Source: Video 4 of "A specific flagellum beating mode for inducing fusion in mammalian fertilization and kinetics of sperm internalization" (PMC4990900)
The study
The authors pair one mouse sperm with one zona-free metaphase II oocyte and film them live by confocal microscopy. A microfluidic chip holds the oocyte in a cup above a small opening, so that the contact area is seen from the front.

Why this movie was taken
It is the long front-view recording of one gamete pair in the chip. The sperm comes from an Acr-EGFP male and was chosen as acrosome-reacted (no EGFP signal); the oocyte is wild-type (both C57Bl6). The oocyte was preloaded with Hoechst 33342, which fluoresces blue when bound to DNA; the dye can pass from egg cytoplasm to sperm DNA if the membranes fuse. Left: bright field. Right: Hoechst, 405 nm excitation, labelled sperm DNA. Stacks of 10 planes, 1.5 µm apart, were acquired; whether the right panel is one plane or a projection is not stated. The clock gives time since sperm-egg contact, from 3 min 00 s to 100 min 16 s, over 204 frames. Scale bar 10 µm.

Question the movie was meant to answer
How do the sperm's appearance in bright field and its Hoechst signal (brightness, size, shape, position) change, if at all, over time after contact, and when?

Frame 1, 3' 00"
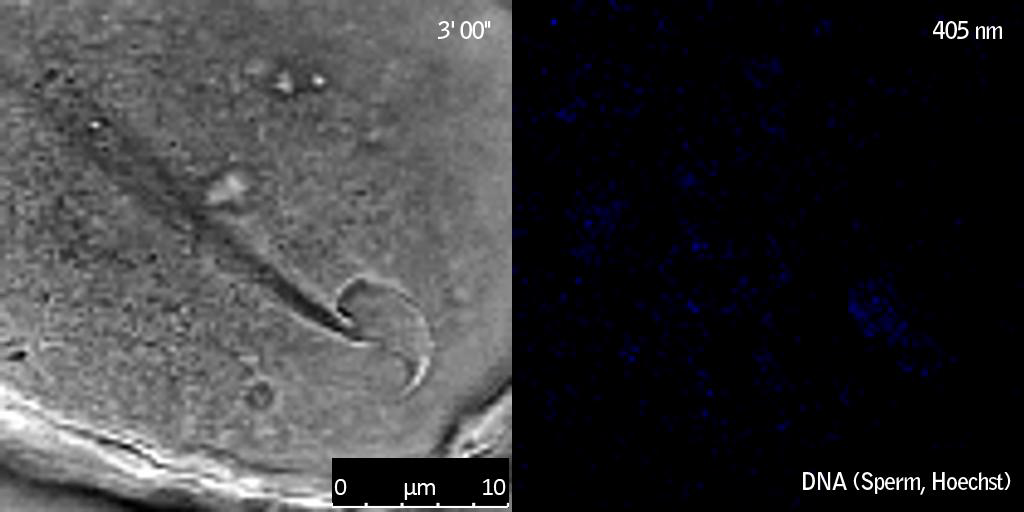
A single mouse sperm lies against the plasma membrane of a zona-free egg arrested in metaphase II, and the recording will test whether and when the two cells become one. The sperm head shows its hooked outline in bright field, with the midpiece and tail trailing away behind it. Its DNA is packed tightly by protamines. Because this sperm was chosen as acrosome-reacted, the membrane proteins needed for binding and fusion should already be exposed. In the mouse, sperm IZUMO1 binds egg JUNO, egg CD9 supports the later steps, and the membranes normally merge over the equatorial part of the head.

The egg's cytoplasm carries free Hoechst, so a fusion pore would let dye reach the sperm DNA and bind there. After fusion, egg factors normally reduce the protamine disulfides and exchange protamines for histones, so the nucleus swells.

At 3 min the sperm is in contact but still has a compact, sharply outlined head. A faint, grainy Hoechst signal already fills the rear of the head; no single grain outshines the scattered background, but on average the patch is about five times brighter than it. This could be a little dye that leaked from the egg, weak autofluorescence, or the first dye through a very young pore, and one frame cannot separate these. Nothing yet shows that fusion has occurred.

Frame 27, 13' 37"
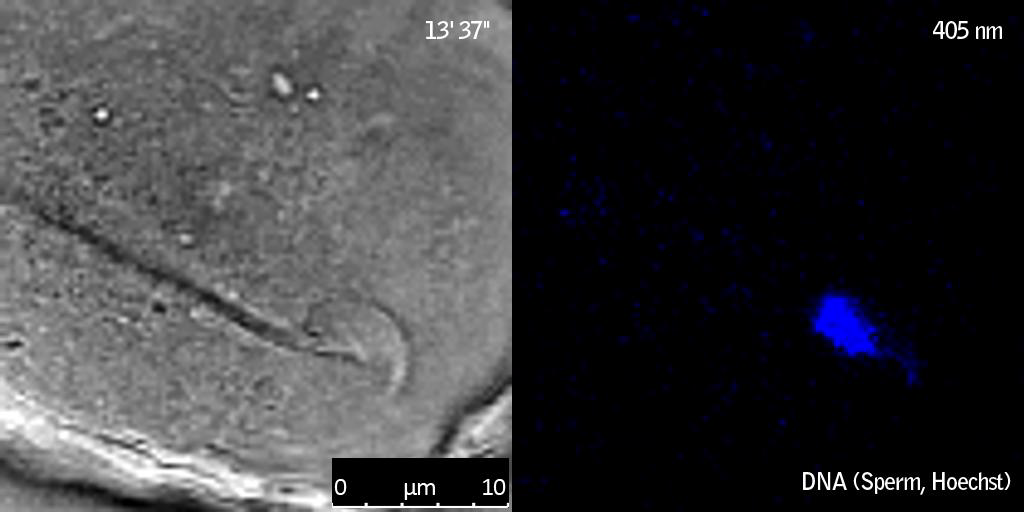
The sperm and egg have probably fused, because the egg's Hoechst is now reaching the sperm DNA in quantity. The nuclear signal stays at its faint starting level to 4' 27", begins to climb at about 5 min, is three times higher by 6' 32", and reaches a solid, bright patch by 13' 37". The sperm head drifts only about 0.7 µm in the first minute and then holds nearly still from one frame to the next. In mouse eggs, arrest of the beating that moves the head marks fusion to within about a minute (PMC12894720), so this stillness agrees with a pore opening within the first few minutes. Leakage through the sperm's own membrane, which Hoechst 33342 can cross, is less likely, since a non-fertilizing pair in the same study shows no head-shaped signal up to 9 min, though at lower magnification.

The gradual rise probably reflects slow dye delivery and limited access to protamine-packed DNA. The rear and middle of the head stain most, with only a faint extension into the hook. In mouse and rat sperm the hook is largely perforatorium, a protein extension of the perinuclear theca that reaches past the tip of the nucleus (PMC8347300), so it may simply hold little DNA.

The bright rim around the rear of the head is lost between about 9 and 12 min while granules elsewhere in the egg keep their contrast. Egg membrane and cytoplasm are probably beginning to surround the head, although a small focus shift could contribute. The stained nucleus has not clearly enlarged, so decondensation is not yet evident.

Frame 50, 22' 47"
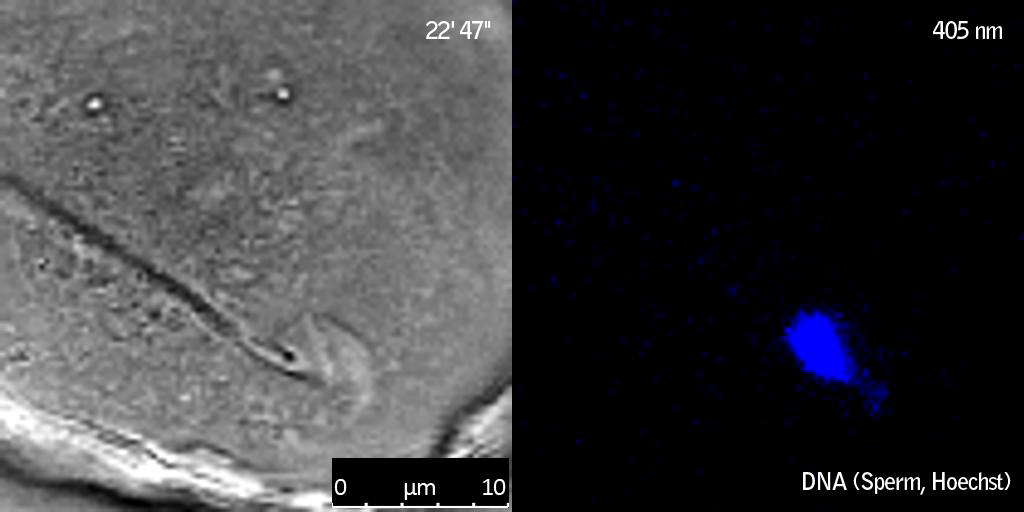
The sperm nucleus is still filling with Hoechst, and its stained area grows by about a third, from 7.5 to 10 µm², without losing its tapered shape. Its rear and middle go from a grainy patch to a nearly uniform, bright one by about 18 to 20 min, after which the display is saturated and further binding cannot be read from brightness. More dye pushing a saturated edge outward could explain all of the growth, while a first slight loosening of the chromatin cannot be excluded; protamines probably still hold most of it compact. The hook end stays faint, so the uneven staining is lasting rather than a brief delay in dye spread.

The head and its attached midpiece shift and tilt together by about 2 µm. The rim of the chip opening stays fixed, so the movement belongs to the cells. Egg granules move by different amounts and in different directions, one of them 1.6 µm, which fits movement of the egg cortex or cytoplasm carrying the sperm better than drift of the whole egg. The hook's outer edge has blurred further, consistent with continued incorporation or a change in focal depth, while the neck remains visible, so the head and tail still appear joined.

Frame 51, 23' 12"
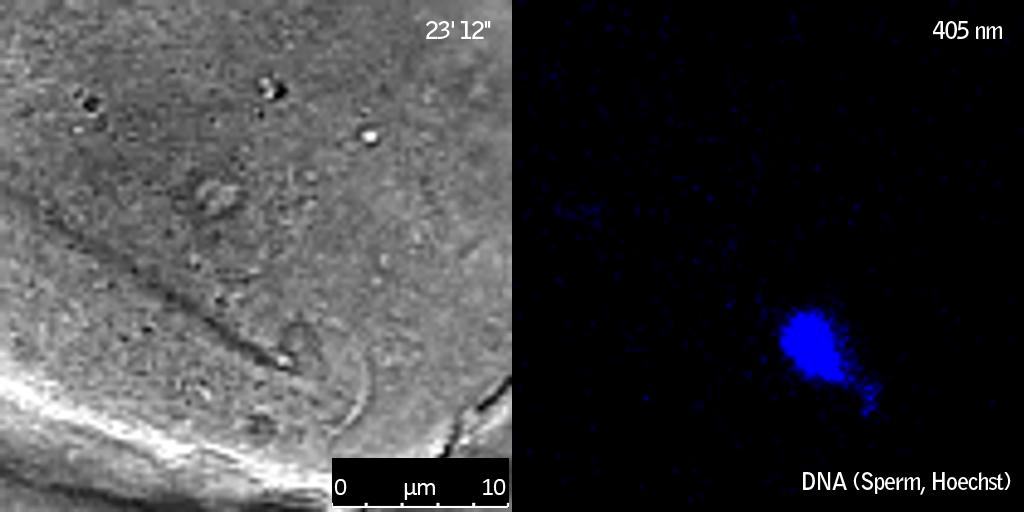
The sperm nucleus and its joined midpiece show no clear biological step in these 25 s. The midpiece loses contrast abruptly, but egg granules across the field and the rim of the chip opening below the egg change at the same moment, so a shift in focal plane explains this better than sudden engulfment of the tail. The hook's curved outer edge is sharper again, so its earlier blurring was at least partly focus and is weak evidence for incorporation.

The Hoechst-stained DNA keeps its size, brightness and faint hook end. Its move of about half a micrometre and slightly rounder rear are too small to separate from drift or a new optical section. Dye-accessible chromatin therefore still appears compact, with protamines probably holding it. Fusion remains supported by the earlier rise in dye, while how far the egg has taken in the head and tail stays unresolved.

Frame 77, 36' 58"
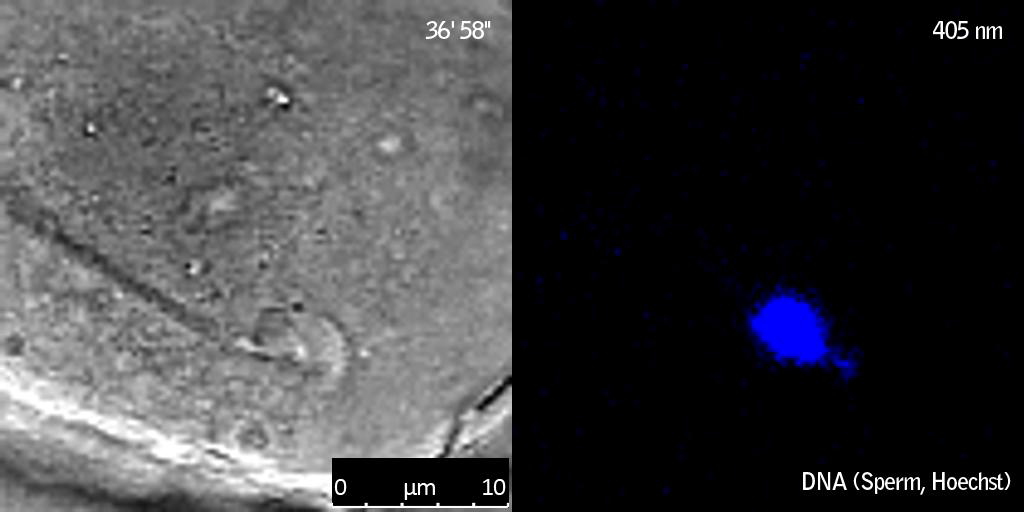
The sperm nucleus is probably starting to loosen. Its Hoechst-stained body slowly becomes wider and rounder, most clearly after about 30 min, going from a tapered wedge to a stubby oval with only a modest gain in area. Early reduction of protamine disulfides by the egg's glutathione, before much protamine is exchanged for histones, could do this. Head rotation, or more dye spreading a saturated edge, could look similar, so full decondensation is not shown. The hook end stays faint and looks shorter by 36' 58", still lagging behind the main body.

In bright field, the hook's long curved edge shrinks to a short, rounded cap, fitting either a remodelling or a tilting head. The head moves nearly 2 µm tailward while nearby egg granules shift slightly the other way, so whole-egg drift cannot explain this motion; the egg cortex or cytoplasm is probably moving the sperm locally. The neck looks paler but still lines up with the midpiece, so separation is not evident.

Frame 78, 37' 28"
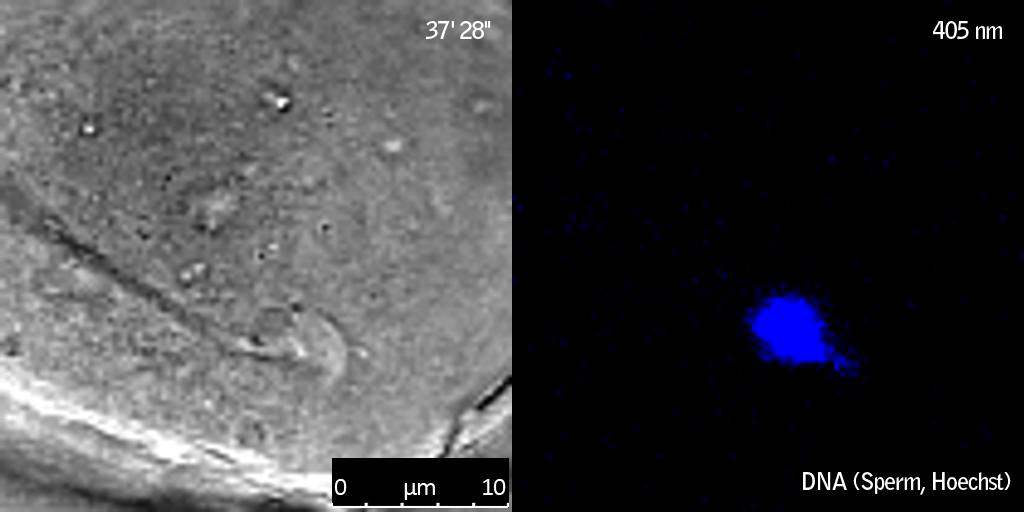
The sperm nucleus takes no visible further step in these 30 s, so any loosening must be gradual rather than a sudden release of packing. The Hoechst-stained body keeps its stubby oval shape, area and position, and the small fringe changes at its edge and at the faint hook end are within frame-to-frame noise. The rounded cap of the head also stays in place, so the tailward movement seen earlier is not continuing at a detectable rate.

The egg's cytoplasm is less still. Small granules beside the midpiece change their arrangement, and one bright granule now appears as a pair, while larger landmarks nearby barely move. Local organelle motion is probable, though a slight change in focal plane could bring different granules into view. That focal change would also explain the midpiece's somewhat broader, softer far end. The midpiece still runs in line to the neck, so head and tail appear joined.

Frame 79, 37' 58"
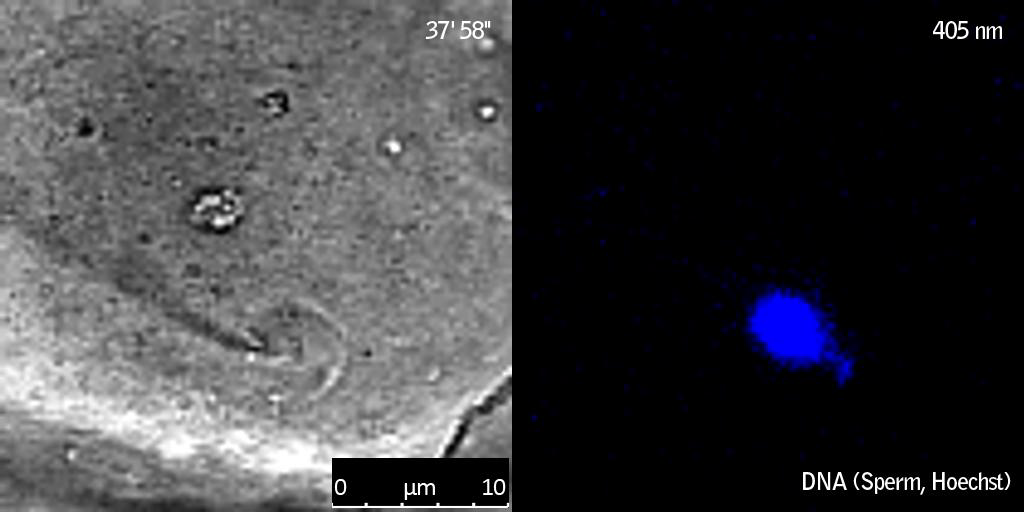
The sperm nucleus shows no clear new step in these 30 s; the optical section has changed more than the cells. Granules across the egg reverse or gain contrast together and the rim of the chip opening softens, so a focal shift explains the abrupt fading of the far midpiece better than engulfment or breakdown. The segment nearest the neck stays sharp, so the midpiece probably slopes in depth, with its far part now out of focus.

The head again shows a long, thin curved edge. The short cap described at 36' 58" was therefore at least partly a focus effect and is weak evidence for remodelling.

The Hoechst-stained DNA keeps its stubby oval body. Its area rises by about 10%, but in step with the new optical section, so this cannot be counted as loosening. Its hook end looks slightly brighter and bent, lying along the head's curved edge. The hook therefore still contains stainable DNA and has not clearly been drawn into the body, although the new focal depth could account for its greater visibility.

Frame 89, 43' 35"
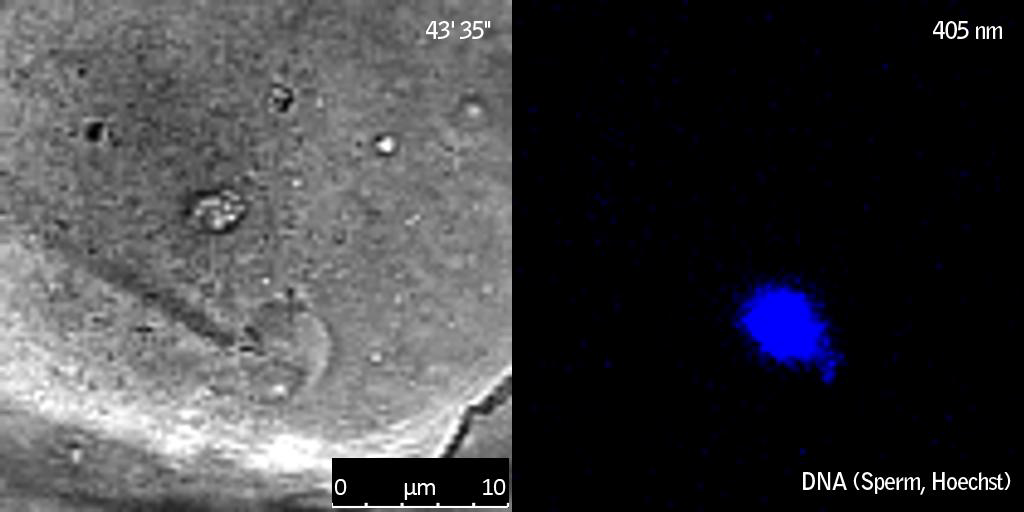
The sperm nucleus is loosening slowly while its hook end and main body come closer together. The Hoechst-stained body gains about 15% in area in under six minutes, widening along both axes and beyond frame-to-frame variation, with a more ragged edge. The hook's faint DNA signal moves nearly 1 µm tailward, more than the body does, so the gap between them narrows from both sides. Relaxing protamine packing could let the body swell and the hook retract, but more dye at a saturated edge and a tilt of the head could produce part of each change.

The head's curved edge also moves about 1 µm tailward and becomes shorter and rounder, mostly after about 41 min. The large granule cluster nearby hardly moves, so the egg's cortex or cytoplasm is probably carrying the sperm locally. This time the DNA and the head outline change together, which favours a real change of head shape or tilt over focus alone.

The dark front of the midpiece recedes even further, leaving a paler neck. This could be early loosening of the head-tail junction or a focus change; separation is not shown.

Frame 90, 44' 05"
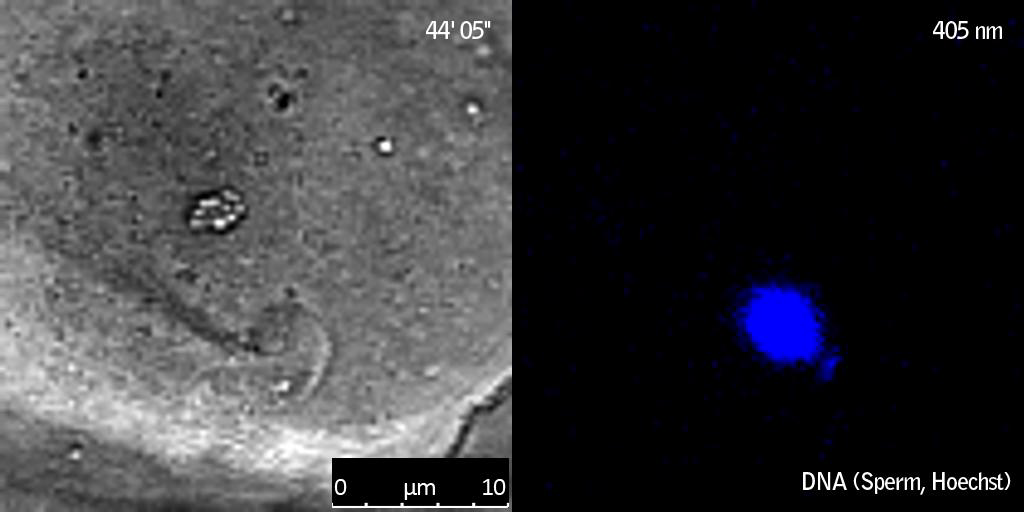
The sperm head and tail still appear joined, and its nucleus takes no clear new step in these 30 s. A dark, continuous line now runs from the midpiece through the neck to the rear of the head. Egg granules across the field sharpen or change contrast together, so a focal shift best explains its return, and the paler neck at 43' 35" is no longer good evidence of a loosening junction.

The head's curved edge is longer and thinner again, so its earlier shortening was also at least partly focus, not a lasting change of shape. A faint curved line has appeared alongside the neck, on the side facing the rim of the chip opening; it could be a membrane fold or part of the head's outline, but one frame cannot tell.

The Hoechst-stained DNA stays a stubby oval of similar size with a smoother edge. The hook end remains as a small spot, joined to the body only by a dim gap, and has not moved closer. Chromatin loosening therefore remains slow at most, and dye-accessible DNA is still unevenly distributed.

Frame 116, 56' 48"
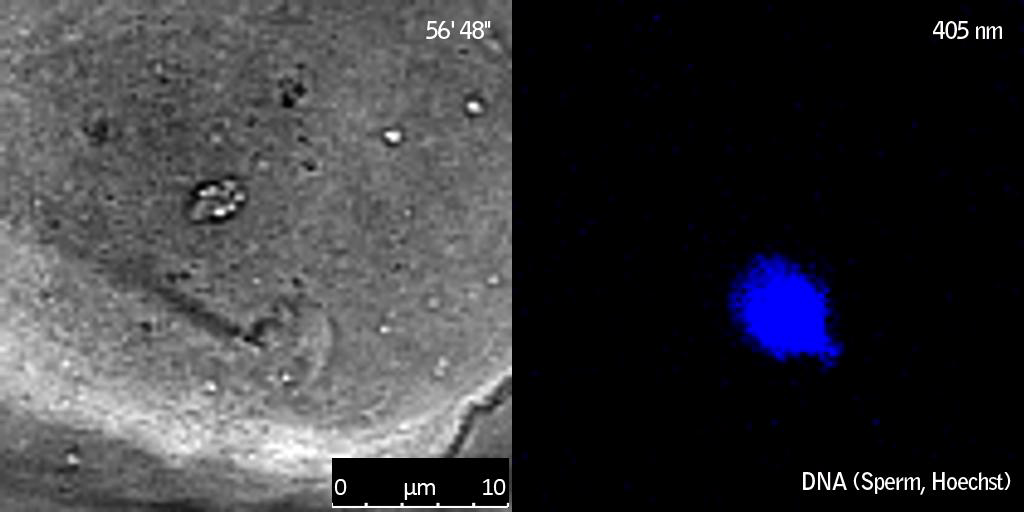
The sperm nucleus is now probably decondensing: its Hoechst-stained DNA spreads over roughly a third more area, more than the flicker between neighbouring frames. The growth is gradual. The dim gap to the hook end largely fills by about 48 min, and from about 52 min a broad, less bright fringe extends from the rear of the nucleus, away from the hook. Less dense chromatin at the edge is what loosening protamine packing would produce, with egg glutathione breaking disulfides and histones perhaps starting to replace protamines. Added dye at a saturated edge or a tilting nucleus could contribute.

The hook spot, midpiece and large granule cluster all shift about half a micrometre the same way, so whole-egg drift explains most of the hook's displacement; the body has spread toward it rather than the hook clearly retracting.

In bright field the head's curved edge persists but pales, and the far midpiece fades, possibly through focus. The curved line beside the neck was gone by about 46 min, so it was not a lasting structure in view.

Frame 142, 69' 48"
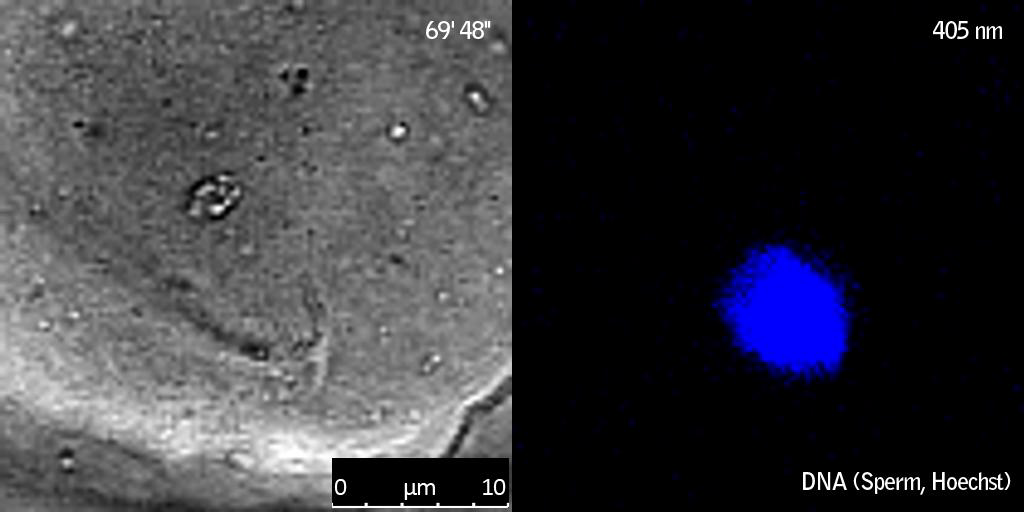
The sperm nucleus is decondensing clearly and faster than before. Its Hoechst-stained DNA gains roughly two thirds more area in 13 min, at about 4% per minute for most of the interval and far beyond frame-to-frame flicker, reaching about 7 µm across. It spreads on all sides and slightly more toward the hook, which becomes a short nub by about 63 min and is lost in the broad, rounded front by 69' 48". The tip itself barely moves, so expanding chromatin has probably merged with it rather than pulled it back. Continued loosening and removal of protamines, with egg histones taking their place, would explain this. More dye at a saturated edge could add to the apparent size, but would less easily explain the lost taper.

In bright field, the head's curved edge becomes straighter and shifts slightly tailward, while the DNA now extends past it. The edge therefore may no longer bound the chromatin, perhaps being a remnant of the sperm head's covering. The midpiece's front end moves about half a micrometre toward the rim of the chip opening and bends, while the large granule cluster barely moves, suggesting local displacement. Whether the neck has detached remains unclear.

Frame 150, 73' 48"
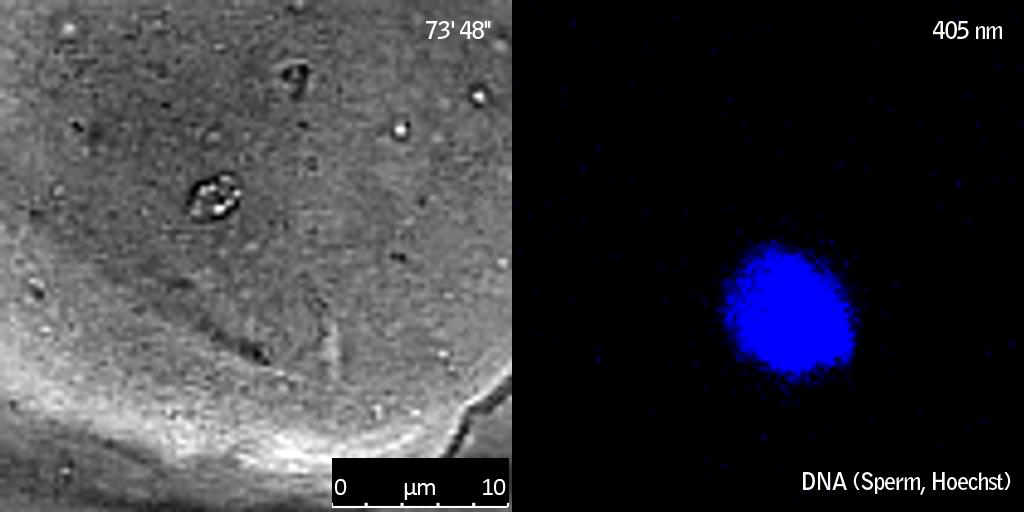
The sperm chromatin is still decondensing, more slowly, and it spreads forward rather than moving as a whole. Over 4 min the Hoechst-stained area grows by about 7%, small but steady and well above frame-to-frame flicker. Its rear margin beside the midpiece stays in place, while its front margin advances by about 0.3 µm and the head's remnant edge by about 0.4 µm. Swelling chromatin may therefore be carrying the remnant edge with it. Small granules beyond the head drift 0.3 to 0.5 µm the same way, so local displacement or flow of the egg's cytoplasm also contributes; the large granule cluster and the midpiece's front end barely move, which argues against whole-egg drift.

The dark specks bridging the neck fade gradually, leaving a wider, paler gap between midpiece and head. This could be the head-tail junction loosening, but the neck has paled and returned before and several granules change contrast, so focus remains an alternative and separation is not shown.

The DNA keeps its broad, rounded form with a small corner at one side.

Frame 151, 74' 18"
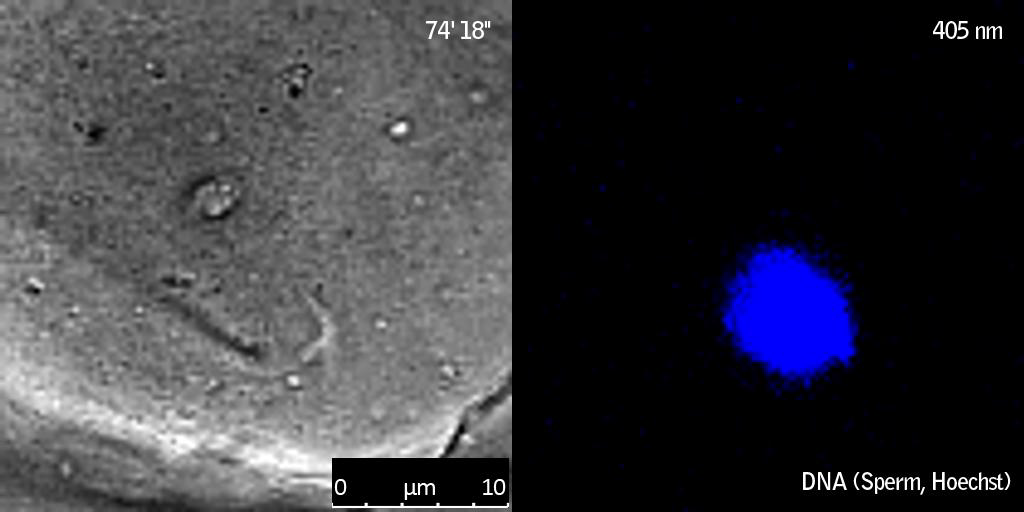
The sperm chromatin takes no clear new step in these 30 s. Its Hoechst-stained area keeps its size, position and broad, rounded form with one small corner, and the edge changes are no larger than flicker, so any further decondensation is slow.

The head's remnant edge now appears as a thin, bent line with two arms, each about 2 to 3 µm long, just inside the front margin of the DNA. Egg granules and the midpiece change contrast at the same moment, so a new focal plane probably reveals this bend rather than the edge folding suddenly. The straighter edge described at 69' 48" was therefore at least partly a focus effect. The line could be a remnant of the perinuclear theca, the stiff shell around the sperm nucleus, but nothing here labels it.

The midpiece is sharp again, and its front end overlaps the margin of the DNA. Swollen chromatin thus occupies much of the pale gap before the head edge, so that gap is weak evidence for head-tail separation.

